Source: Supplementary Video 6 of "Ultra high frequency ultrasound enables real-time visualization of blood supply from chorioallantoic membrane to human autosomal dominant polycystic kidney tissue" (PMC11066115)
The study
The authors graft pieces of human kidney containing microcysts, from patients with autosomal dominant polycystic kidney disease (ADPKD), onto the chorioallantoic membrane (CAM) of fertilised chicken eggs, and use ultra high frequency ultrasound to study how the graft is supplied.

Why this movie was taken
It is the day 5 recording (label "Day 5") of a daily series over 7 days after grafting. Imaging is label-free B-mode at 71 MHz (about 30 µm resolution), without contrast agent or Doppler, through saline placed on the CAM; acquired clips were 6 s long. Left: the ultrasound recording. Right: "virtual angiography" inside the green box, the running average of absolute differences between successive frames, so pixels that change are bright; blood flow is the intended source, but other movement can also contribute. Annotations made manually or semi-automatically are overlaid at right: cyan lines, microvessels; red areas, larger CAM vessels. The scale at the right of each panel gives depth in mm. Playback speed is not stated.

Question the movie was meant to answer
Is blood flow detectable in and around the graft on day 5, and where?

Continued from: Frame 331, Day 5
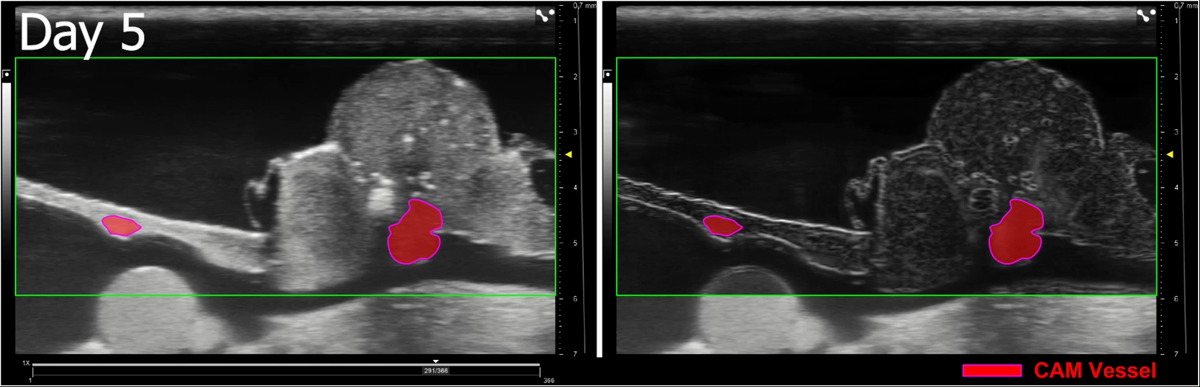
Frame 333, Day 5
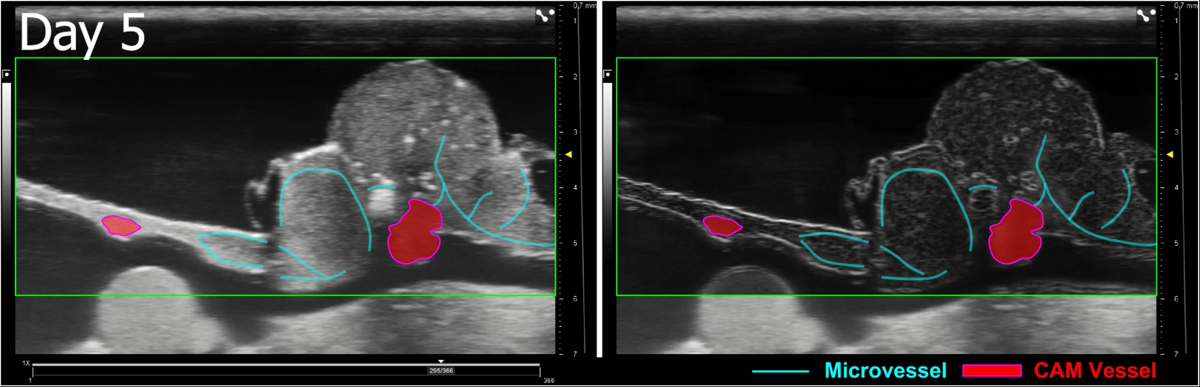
The chick's vessels, the graft and the collar show no lasting change. If the clip spans 6 s, this interval lasts only about 0.07 s, roughly a quarter of one heartbeat, and the tissues shift by less than 0.02 mm as part of that beat. The returning Microvessel lines therefore mark an interpretation and not vessels opening or growing. The carried-over average adds no new evidence of flow.

Comparing the collar just before and after the lines return refines which parts of the arch are credible. The haze under its crown continues down the limb facing the graft, ending in a weak patch about 0.3 mm from the large CAM vessel. Changes along this limb do not repeat with the beat, so a small branch between this vessel and the collar is plausible, although no connection is resolved. The opposite limb lies almost directly on the collar's bright edge and its changes mostly repeat, so the pulse could explain it. The oblique line in the lower collar shows no distinct channel by eye, but it too follows non-repeating change, which weakly favours flow. Most of the graft's dome remains without a marked vessel.

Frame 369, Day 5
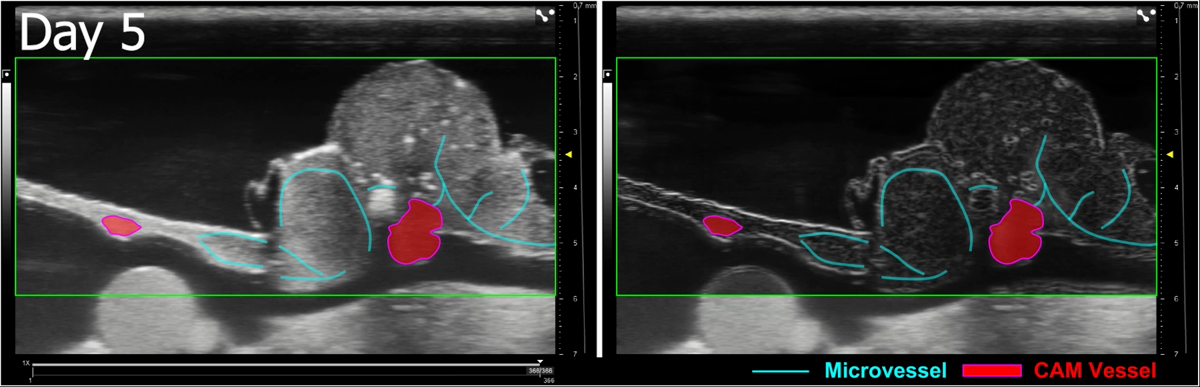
The chick's circulation shows no lasting change as the replay ends, about 1.2 s or four heartbeats if the clip spans 6 s. Graft, collar and nearby embryo tissue bob and rock by a few hundredths of a millimetre each beat and return. The fixed CAM Vessel areas cover both large lumens here, so calibre cannot be judged; only their unchanged surroundings can be claimed.

When the Microvessel lines lift and return, the same haze shows toward the lower graft, with the fainter trace at the collar's crown and the weak patch near the large vessel. Because the average is carried over, this repeats earlier evidence.

On day 5, then, host flow is very probable in the two large CAM vessels and probable in small feeders climbing from the larger one, whose upper branch probably enters the lower graft. It is moderately supported in the opposite collar's crown and inner limb, and tentative in the thin CAM. Most of the dome shows no resolved path: its echoes change almost only with the heartbeat. Capillaries there could still be perfused below resolution.

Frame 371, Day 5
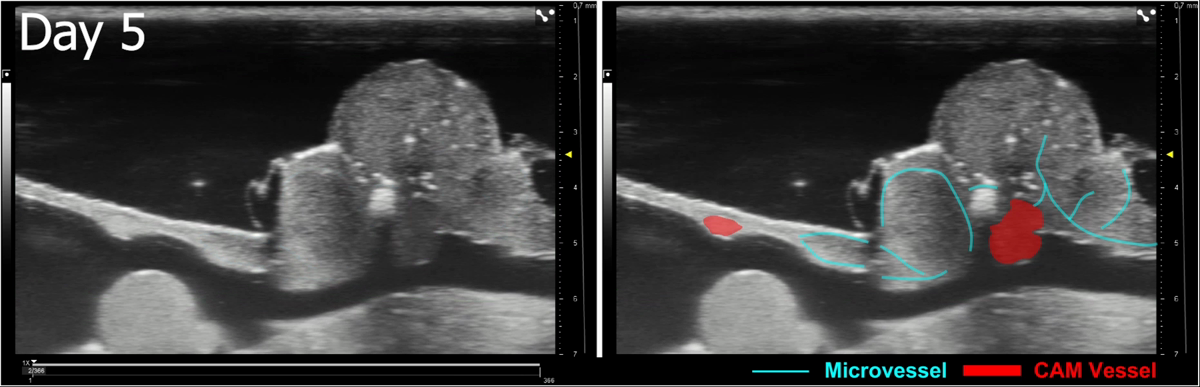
The chick's circulation shows no new change here: the recording has returned to its start, so the lower position of the deep embryo tissue is its earlier position and not a fresh movement. The averaged-difference view has been replaced by ordinary tissue echo, so flow cannot be judged from the right panel now. The same Microvessel lines and CAM Vessel areas instead place the proposed supply on the anatomy.

The smaller vessel's contents look nearly as bright as the surrounding CAM, whereas the larger vessel, lying beneath the graft, looks much darker. Both probably carry the same blood, so the graft and its reflectors probably weaken the sound reaching the larger one.

The climbing branch passes beside a dark patch in the lower graft, which could be shadow, a microcyst or less dense tissue. The branch lies about 1 mm inside the dome's free edge, so it probably runs in the graft itself and not only along its border. No walled channel is visible along it, so vessel entry rests on the earlier non-repeating echo changes and remains probable but unproven.

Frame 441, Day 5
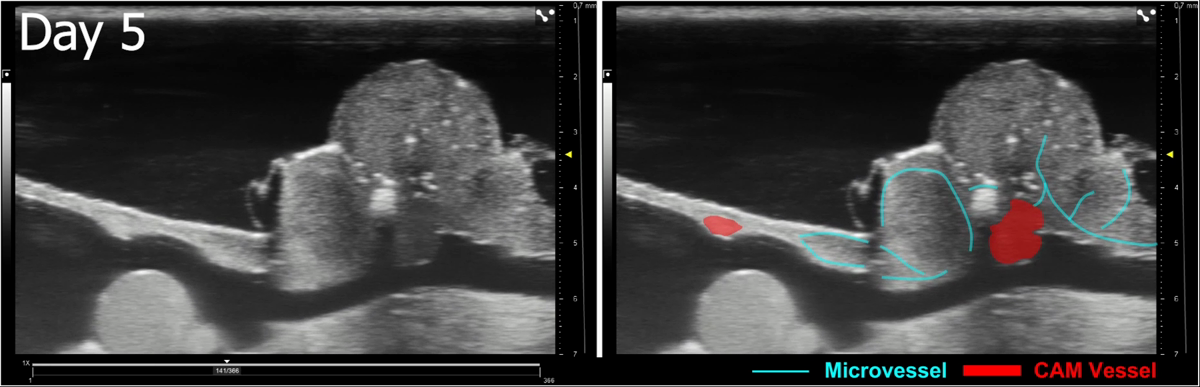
The chick's CAM keeps its overall shape while blood very probably continues through it, over about 2.3 s (eight heartbeats) if the clip spans 6 s. This is a replay of the opening, so it adds no independent evidence. The recording without overlay leaves the vessel walls visible. The smaller vessel's lower wall and the membrane above it rise and fall together by about 0.04 mm with every beat, as the neighbouring membrane does, and end without net displacement. Because both walls move nearly together, this is the whole sheet bobbing and not clear arterial distension, so artery and vein remain indistinguishable. The graft answers each beat with a sideways rock of similar size.

The smaller vessel's contents still blend into the surrounding CAM, probably because red cells scatter sound about as strongly as stroma here. Its identification as a perfused vessel therefore rests mainly on echoes that keep changing without repeating from beat to beat. The rounded body below also sways slightly with the pulse. No resolved channel appears along the branch marked into the lower graft, and perfusion of the core remains unshown.

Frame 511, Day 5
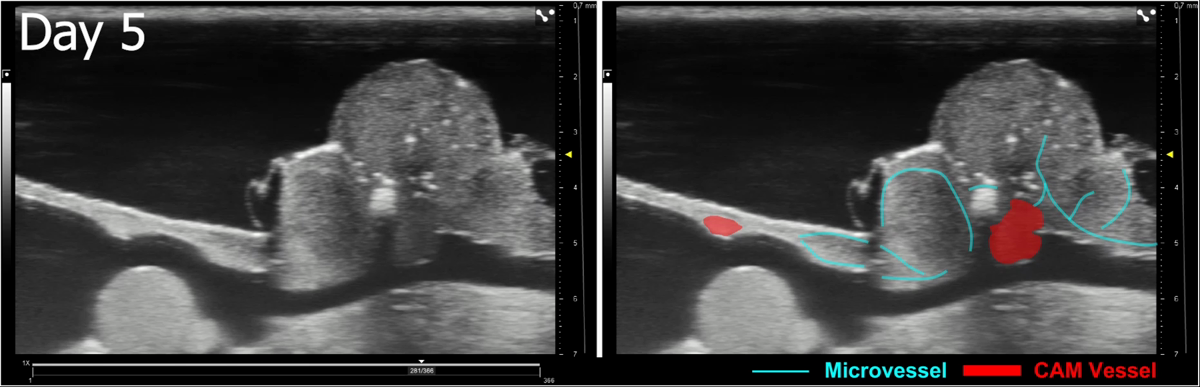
The chick embryo probably shifts beneath the graft once, as deep tissue rises by about 0.15 mm, mostly within the first 0.5 s of a roughly 2.3 s interval (if the clip spans 6 s). It peaks near 0.2 mm in places, then sinks about halfway back and holds there for nearly a second, bobbing by about 0.04 mm with each of the interval's eight heartbeats. This is a replay of the shift already described; its quick rise, partial return and plateau suit a body movement or amnion contraction, superimposed on the regular pulse.

The fluid beneath the large CAM vessel thins by about a third at the peak, yet the vessel's lower wall moves by only about the 30 µm resolution. The fluid probably slips aside, sparing the vessel from compression. Graft and reflectors rock sideways by about 0.04 mm throughout, in time with the heart and not with the shift.

The grey texture inside the lumen keeps changing without recurring from beat to beat, whereas the graft's speckle returns each time, as moving blood would produce. No resolved channel appears along the branch marked into the lower graft.

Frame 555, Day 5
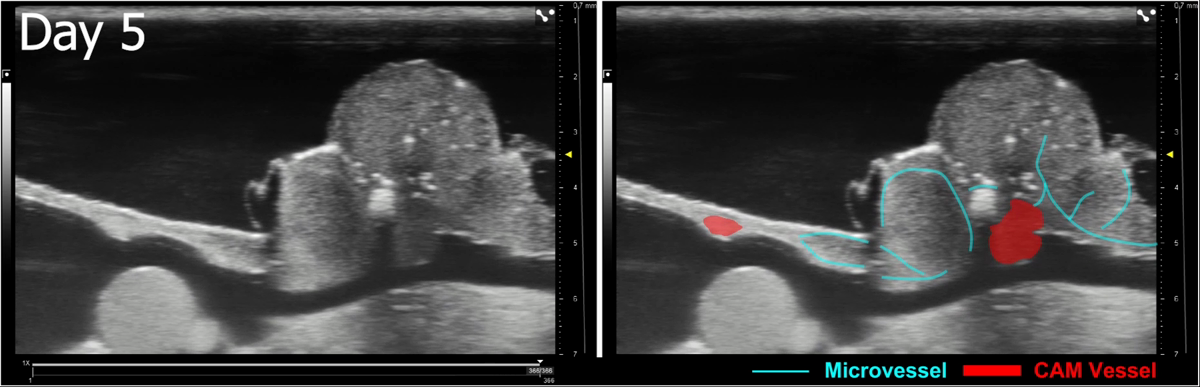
The chick's CAM and graft hold their overall shape through about 1.4 s (five heartbeats if the clip spans 6 s) as the recording reaches its end again, bobbing and rocking by about 0.04 mm with each beat. This is a replay, so it adds no independent evidence of flow. The rounded body below the membrane, which behaves as a lumen or chamber of moving particles, ends only about 0.02 mm closer to the graft, which is within its swing during a beat. It therefore shows no clear creep here. The smaller vessel's lower wall moves with the surrounding membrane and not by itself.

In the unmarked recording, the CAM next to the collar is mottled with small dark flecks. Blood in the smaller vessel is about as bright as stroma, so these flecks are more likely loose, fluid-rich tissue than lumens, and they weakly favour oedema there. The membrane's proposed Microvessels therefore remain tentative, the lower one being the more credible. Host flow is still best supported in the large CAM vessels, next in the feeders climbing from the larger one, probably into the lower graft, and unshown in its core.

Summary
A piece of human ADPKD kidney, cut off from its own circulation, sits on the chick CAM, whose mesodermal arteries and veins supply blood. Everything shown comes from one clip on day 5 (366 images, about 6 s), played three times. The embryo's heartbeat is visible throughout: the membrane bobs and the graft rocks sideways by about 40 µm, 3.4 times per second, near 205 beats per minute and close to published embryonic rates (PMC6891743). Against this rhythm, solid graft speckle returns after each beat, while echoes in a lumen of roughly 0.9 by 1.2 mm under the graft and in a smaller one in the CAM never recur, as chick blood flow would produce, up to the end of the clip. A hazy band rose from the larger vessel, probably through small feeders, about 1 mm upward and probably into the lower graft. Deep tissue, probably embryo, shifted once by 0.15–0.2 mm and returned about halfway, while the vessels scarcely followed. The later passes kept the accumulated average and added the authors' CAM Vessel and Microvessel markings; the last returned to plain tissue echo. They clarified anatomy without adding independent evidence of flow. No vessel growth was recorded.

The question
The movie largely answers it. Around the graft, flow is very probable in the two large CAM vessels: their lumens fill in the first-pass angiography, before any marking, and the CAM Vessel areas that appear when the second pass starts cover the same places. Feeders climbing from the larger vessel are probable, since haze there precedes the Microvessel lines and its changes do not repeat with the heartbeat. The upper branch lies well inside the dome's outline, so flow into the lower graft is probable, though no channel is resolved. In the opposite collar, the arch's crown and inner limb are moderately supported; its outer limb is weak. In the thin CAM only the lower line has support, and the line across the strong reflector has none. In most of the dome the echoes change almost only with the heartbeat. Perfusion of the core is neither shown nor excluded, because capillaries lie below 30 µm.

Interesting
First, the CAM swells into a collar more than 2 mm thick around the graft, and dark flecks mottle the adjoining membrane. This could be oedema, stromal growth or angiogenesis in response to the graft. The thickening is clear, its cause uncertain. Histology with chick endothelial and proliferation markers, compared with inert implants, would separate these. Earlier ADPKD grafts held chick red cells inside human CD31-positive vessels (PMC9330914), so the same stains could show whether the climbing branch is host or joined graft vessel.

Second, the large vessel lies directly against the graft's base. The day 4 recording already marks a large vessel there, so it probably did not arise overnight, but whether it enlarged in response to the graft cannot be told. Measuring its calibre daily, with Doppler and sham-grafted controls, would test this. The rounded body beneath the CAM, about 1.9 mm wide, also holds echoes that never recur; Doppler would show whether it is a great extraembryonic vessel or particle-laden fluid.

Third, strong reflectors cluster at the graft's base, and the largest casts a shadow. They could be mineral, gas or dense matrix, and kidney calcification is common in ADPKD. Confidence is moderate that they are solid or gaseous, low that they are mineral. Micro-CT and von Kossa staining, including tissue fixed before grafting, would show whether they are mineral and predate the graft.

